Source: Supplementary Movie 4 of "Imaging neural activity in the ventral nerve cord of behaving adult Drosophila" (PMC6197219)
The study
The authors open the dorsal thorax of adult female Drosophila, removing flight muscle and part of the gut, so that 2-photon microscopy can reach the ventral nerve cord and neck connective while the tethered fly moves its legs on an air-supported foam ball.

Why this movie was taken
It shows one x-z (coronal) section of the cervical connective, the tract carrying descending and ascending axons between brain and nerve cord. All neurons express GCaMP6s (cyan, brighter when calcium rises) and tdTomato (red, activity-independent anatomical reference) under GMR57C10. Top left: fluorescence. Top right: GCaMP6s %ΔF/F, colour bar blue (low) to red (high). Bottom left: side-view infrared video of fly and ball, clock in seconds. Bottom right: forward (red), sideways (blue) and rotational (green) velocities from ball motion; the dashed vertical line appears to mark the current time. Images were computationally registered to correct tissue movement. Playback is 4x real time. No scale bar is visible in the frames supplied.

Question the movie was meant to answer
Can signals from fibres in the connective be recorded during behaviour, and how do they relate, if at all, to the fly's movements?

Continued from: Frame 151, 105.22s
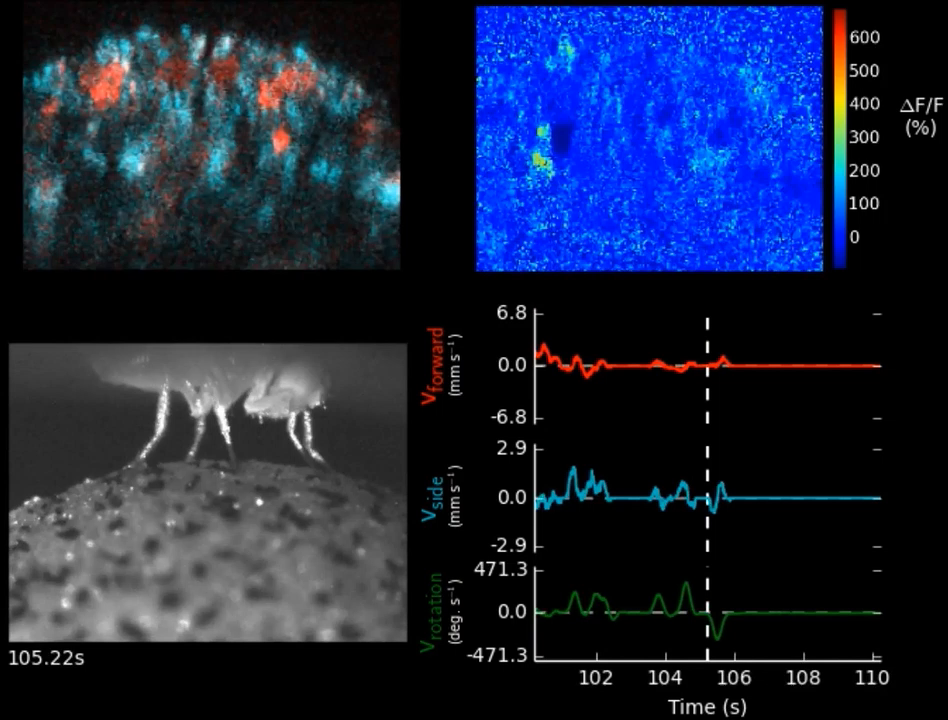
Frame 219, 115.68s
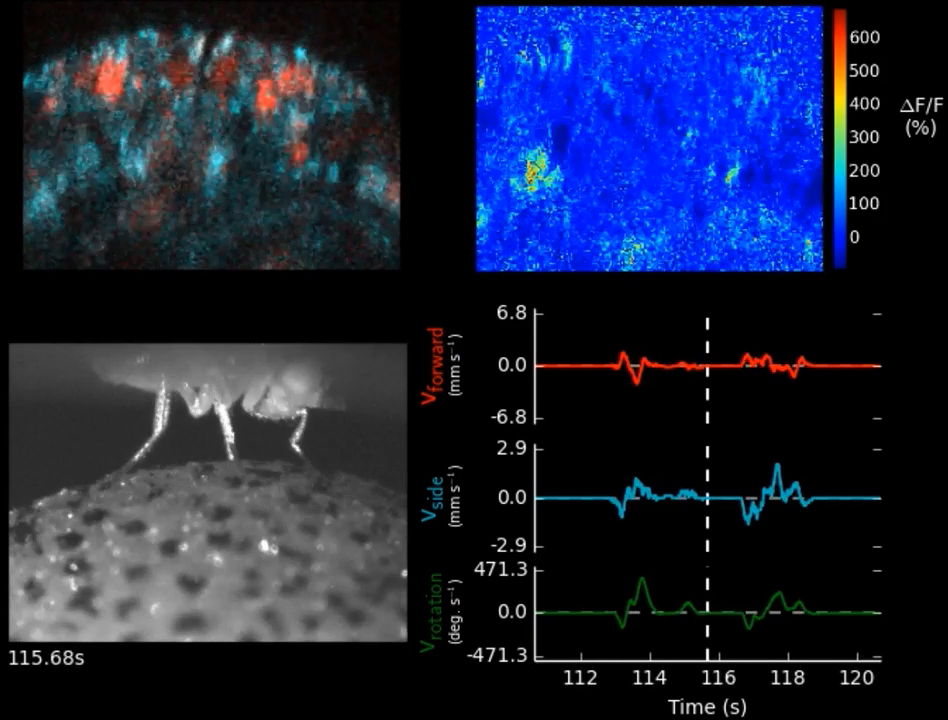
The fly finishes a turn, rests for about seven seconds and turns again, and the connective's broad calcium signal drains and refills. Section-wide GCaMP6s falls by more than a third during the rest, halving its excess about every 2.7s with tdTomato level. It begins to climb within about 0.3s of movement resuming near 113.05s and is up by more than a third by 114.45s. This bout is mainly sidestepping and turning, so forward running is not needed to engage these axons.

The lateral cluster mostly reports position. It exceeds 600% ΔF/F at 105.76s, just after a fast rotation, and is small again by 106.26s; tdTomato there triples and falls back with it. A 300–400% remnant nearby at 106.96s fades by about 107.5s, partly as landmarks shift slightly, so lingering calcium and displacement cannot be separated. In the second bout the cluster flashes at 113.48 and 115.32s, yet is weak during fast rotation at 113.92s.

At 115.68s it still stands at 400–600% in its core. A small turn has just ended and one foreleg appears lifted and blurred before the head, so a shifted bundle, lingering calcium or leg movement could each contribute.

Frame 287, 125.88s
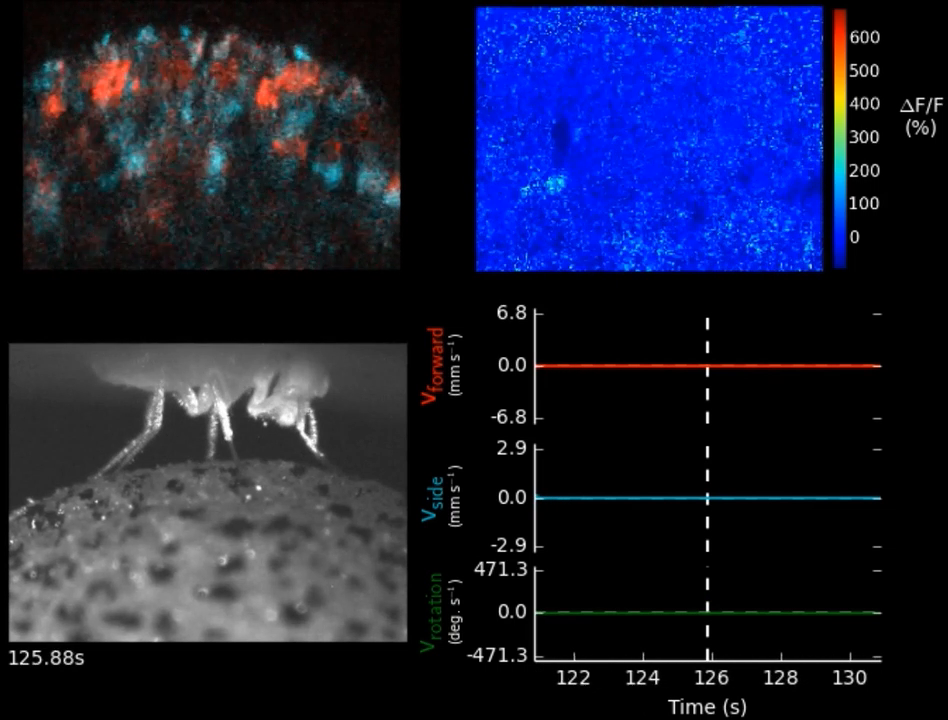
The fly makes one more bout of turning and sidestepping, then stands still, and the connective's calcium peaks and drains with it. Section-wide GCaMP6s reaches its highest level of this bout near 118.75s and falls by more than a third by 125.88s, halving its excess about every 2.7s. tdTomato stays level and landmarks are broadly steady for most of that fade, so calcium clearance and slow GCaMP6s decay are the likely cause.

The lateral cluster exceeds 600% ΔF/F from 117.42 to 118.81s, and the dorsal patch reaches about 400%. The elongated tdTomato array opposite changes little as the cluster lights at 117.42s, but tdTomato at the cluster itself triples then, so the bundle has moved into place even though the opposite landmark looks similar. The cluster collapses between 118.81 and 119.35s, as tdTomato there falls to well under half. A weaker patch of roughly 200–400% persists with small landmark shifts until about 121s, so lingering calcium and residual displacement both remain possible for it. The faint patch at 125.88s borders a dark one, so a slight fibre shift probably explains it.

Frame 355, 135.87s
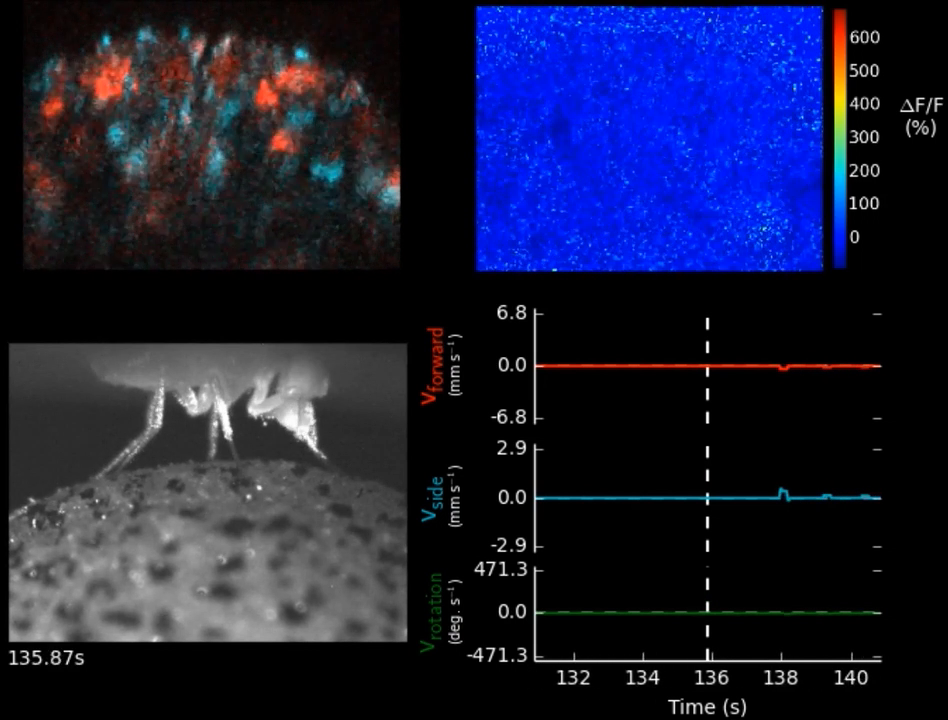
The fly stands still for the whole ten seconds, and calcium across its connective settles to its lowest level since walking began: the legs hold their stance, all three velocities are flat, and section-wide GCaMP6s drifts down by a further tenth or so. This is the longest rest so far, and it shows no broad burst, though isolated spikes could escape GCaMP6s. Several profiles remain GCaMP-bright at near-zero ΔF/F, consistent with resting fluorescence. The labelled lateral bundle stays at the edge, now dim in GCaMP6s.

The faint patch seen at 125.88s lingers through 129.27s and is gone by 130.94s, while its dark neighbour also weakens. That paired loss favours slight fibre displacement, although weak calcium activity is possible. tdTomato profiles opposite the cluster alternate between spread and compact forms without lighting the cluster, so small resting shifts do not bring the bundle into that spot.

From about 132.4s the fly moves its mouthparts repeatedly, and by 135.87s a bright structure, probably the proboscis, extends beneath the head. Section-wide GCaMP6s keeps drifting down meanwhile, so this movement does not strongly engage the connective as a whole; a few responsive axons could be missed.

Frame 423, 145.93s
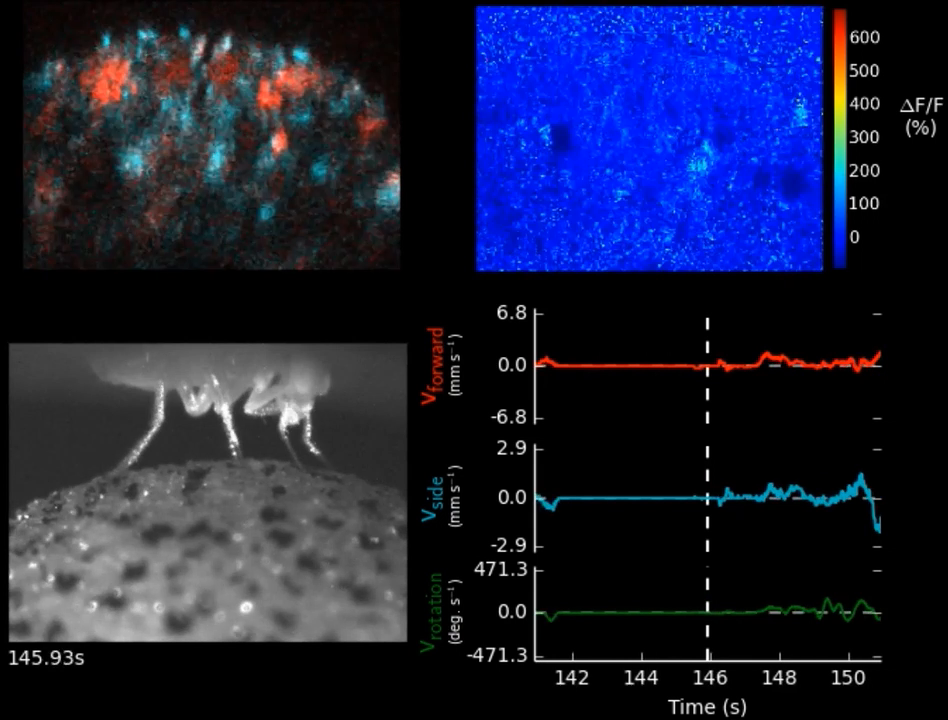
The fly mostly stands, but small postural adjustments are enough to raise calcium in its connective. Section-wide GCaMP6s is lowest near 137.5s, turns upward soon after a slight sideways shift at 138s, and is roughly a third higher by about 142s after a weak step at 141.3s of only about 1 mm/s. It slips back somewhat afterward. tdTomato is level and landmarks are largely steady before 141s, so the early rise probably reflects spiking in many axons: minor leg and body movements seem to engage the tract, not only walking.

The lateral cluster shows no strong signal, and its bundle stays at the lateral edge. Its absence therefore shows that the connective has not moved into its walking position, and does not show that these fibres are silent. The probable proboscis extends and retracts repeatedly, including at 144.30s, without a clear step in the broad signal.

After the weak step, a faint patch of roughly 100–200% ΔF/F persists opposite the cluster, beside dark patches where GCaMP-bright profiles have dimmed or shifted, and the tdTomato profile there becomes compact. The connective has probably settled into a new resting position, though weak calcium activity in that patch cannot be excluded.

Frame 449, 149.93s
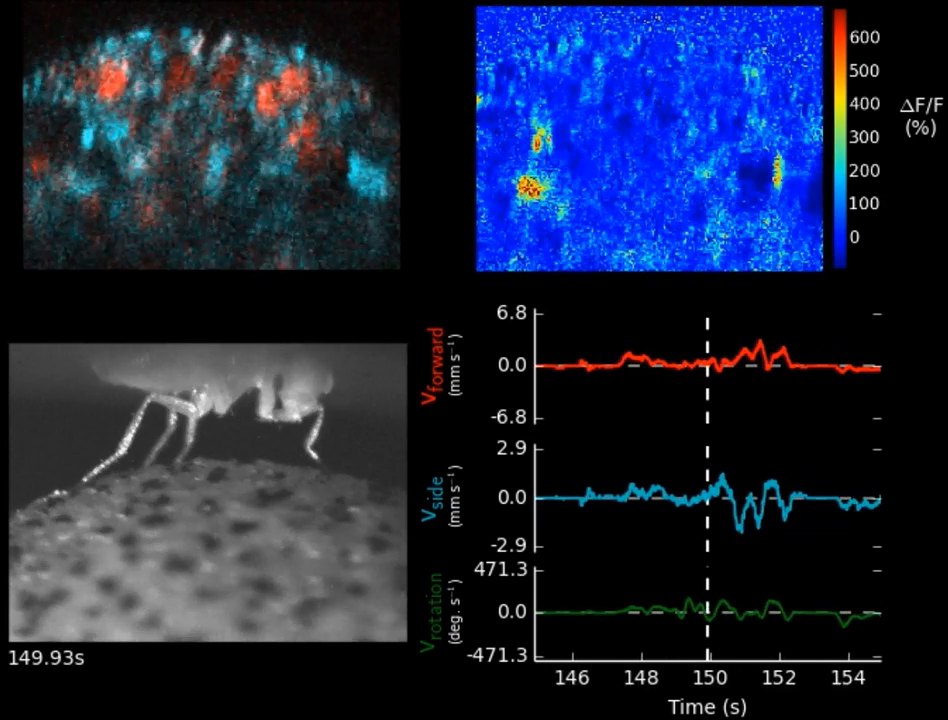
The fly leaves rest and starts stepping slowly, and calcium in the connective rises gradually as stepping continues. Section-wide GCaMP6s gains about a tenth with the small movements from 146 to 147.5s, holds there until about 148.6s, and is roughly a third above its starting level by 149.93s, although mean tdTomato falls as tissue shifts. The rise follows the first movement, which would suit leg feedback, but GCaMP6s is slow enough to hide an earlier command.

The lateral cluster stays at baseline through 147.73s, reaches roughly 300–400% ΔF/F at 147.86s and 500–600% by 148.63s. tdTomato there doubles at the first step and about doubles again by 148.33s, as the bundle moves in from the lateral edge. The delay behind the first movement is therefore mainly the time the connective takes to shift, and does not measure a neural latency. The compact tdTomato profile opposite is already gone at 147.43s, so different parts of the tract move at different moments.

By 149.93s the dorsal patch lights with compact GCaMP-bright profiles as tdTomato rearranges. The opposite edge patch borders a dark one, where a GCaMP-bright bundle has shifted inward, so it too probably marks displacement.

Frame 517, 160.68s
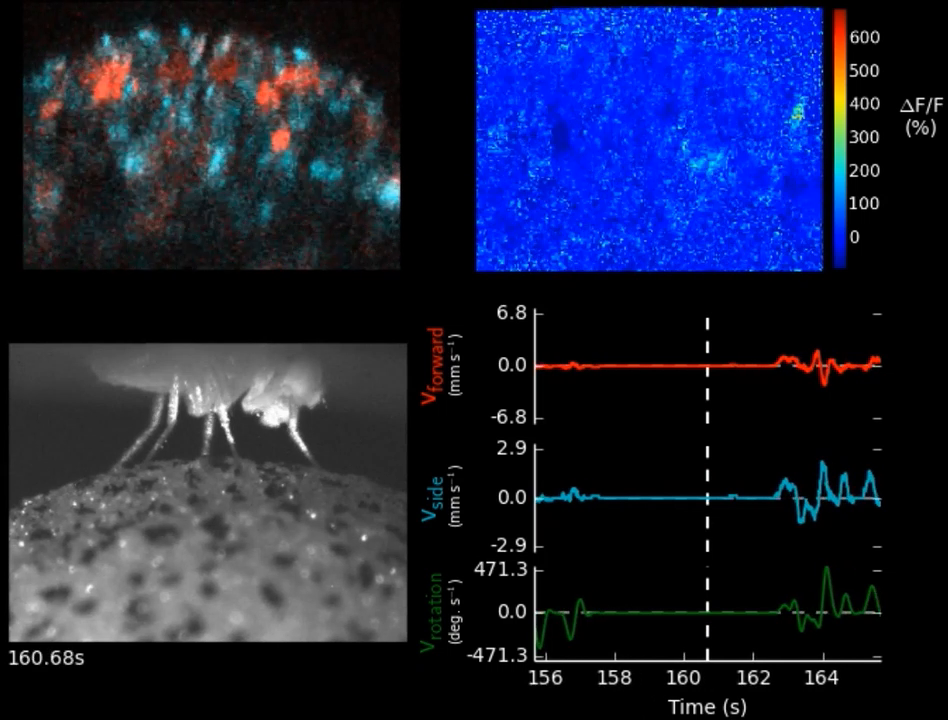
The fly finishes its forward run, sidesteps and turns, and then rests. Calcium across the connective stays high until movement ends and only then drains: section-wide GCaMP6s changes little after the forward run, is highest near 157s after two fast rotations, and falls by about a quarter by 160.68s with tdTomato roughly level. Turning and slow backward drift therefore seem to keep many axons engaged, as forward walking does.

The lateral cluster holds about 400–600% ΔF/F at 151.72s and is mostly lost between 152.06 and 152.42s, when the legs stop and tdTomato there halves. It returns while the fly turns: about 200–300% at 154.66s, above 600% in its core at 155.19s, and strong again from 155.69 to 156.02s around the fast rotation. Between 155.19 and 155.25s it disappears in a single image step, with tdTomato falling to about a quarter. The bundle is thus moving into and out of this spot during turning too, and the cluster shows no reliable preference for forward stepping.

By 159.02s the fly stands, the compact tdTomato profile is back and the cluster is absent. Faint opposite-side patches at 160.68s accompany a slight change in that profile, so a small shift is likely, though weak activity is possible. The probable proboscis is extended meanwhile.

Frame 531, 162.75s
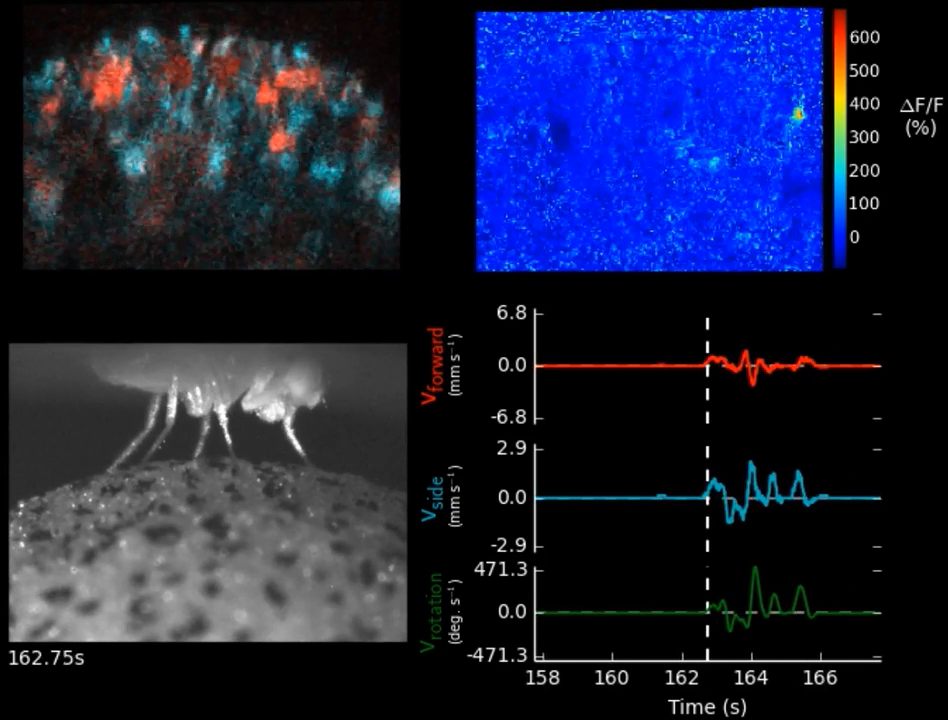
The fly stands for almost the whole interval and begins to move only at about 162.7s, while calcium in its connective is still draining from the previous bout. Section-wide GCaMP6s slips a few per cent with tdTomato level, and shows no rise before this onset or at 162.75s, when ball velocities are just leaving zero. As at 99.8s, that argues against a strong, sustained signal building before the first step, but GCaMP6s rises too slowly to exclude a command that arrived just beforehand. The lateral cluster is also absent, with its bundle still at the lateral edge, and a tiny sideways twitch near 161.4s does not bring it in.

The patch at the opposite edge comes and goes during rest: it is visible at 160.95s, weak by 161.72s, back at 162.02s, nearly gone at 162.48s and about 400–500% ΔF/F at 162.75s. tdTomato in the patch brightens and dims in the same direction, although the compact profile elsewhere holds. Small resting movements are therefore probably carrying labelled fibres into and out of this spot. Brief spiking remains possible, but the patch's return at movement onset is not convincing evidence of recruitment.

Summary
The cervical connective carries descending commands and ascending body-state signals between brain and nerve cord. Spiking admits calcium into its axons and brightens GCaMP6s, while tdTomato reports where the tissue lies. Two things happen when this fly moves. First, GCaMP6s averaged over the whole section rises and falls with movement bouts. It nearly doubles between 81.27 and about 88s, stays high through 93s, drains during rest with a half-time of about 2–3s, and climbs again with slow stepping and turning after 100.6, 113.3 and 148.6s and with small postural adjustments from 138 to 142s. Mean tdTomato stays level or dips slightly, so this probably reflects spiking in many axons.

Second, the connective moves. A bundle bright in both labels lies at one lateral edge at rest and slides inward during movement. The strong lateral ΔF/F cluster appears where it arrives, and tdTomato there rises and falls with it: four- to fivefold at 100.09s, and back to about a third at 86.34s. Nearly all its large jumps match tdTomato in direction. Several smaller patches, such as the medial one at 90.20s, also look like displaced fibres.

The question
The movie answers this partly. Fluorescence can be recorded from connective fibres in a walking fly, and the broad signal does relate to behaviour: it follows whether the fly is moving, over seconds, without clearly tracking speed or direction. The best evidence is the slow fade at rest, when landmarks are mostly steady (94.6–99.8, 107–113 and 121–126s). The most conspicuous ΔF/F cluster is not good evidence by itself, because registration leaves displacement that closely mimics activity; some calcium rise inside the bundle remains possible. Which axons contribute, and whether they carry commands or feedback, stays unresolved with pan-neuronal labelling and slow GCaMP6s. In other flies about 60% of recorded descending neurons encode walking [PMC9605690], and ascending neurons predominantly encode walking [PMC10076225], so both could contribute.

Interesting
First, the broad rise lags movement. At 100.16s the fly already steps but section-wide GCaMP6s is unchanged; no build-up is visible before movement at 162.7s either. This would suit feedback, with low confidence because GCaMP6s is slow. Ascending- and descending-specific drivers, faster indicators and imposed leg movements could test it.

Second, the tract switches between a resting and a walking position, and edge profiles on both sides shift inward (100.09s). Leg or neck muscles, or haemolymph pressure, might move it. I am confident of the displacement, not its cause. Imaging calcium-insensitive GFP with tdTomato, and tracking each bundle before computing a GCaMP6s/tdTomato ratio, would show how much apparent ΔF/F movement alone creates.

Third, small postural adjustments raised the broad signal (138–142s), whereas repeated probable proboscis extension did not clearly do so (132.4–135.87s). The tract may be engaged by leg and body movement more than by mouthparts, but this is one fly and a few events; tracked legs and proboscis in more flies would test it.

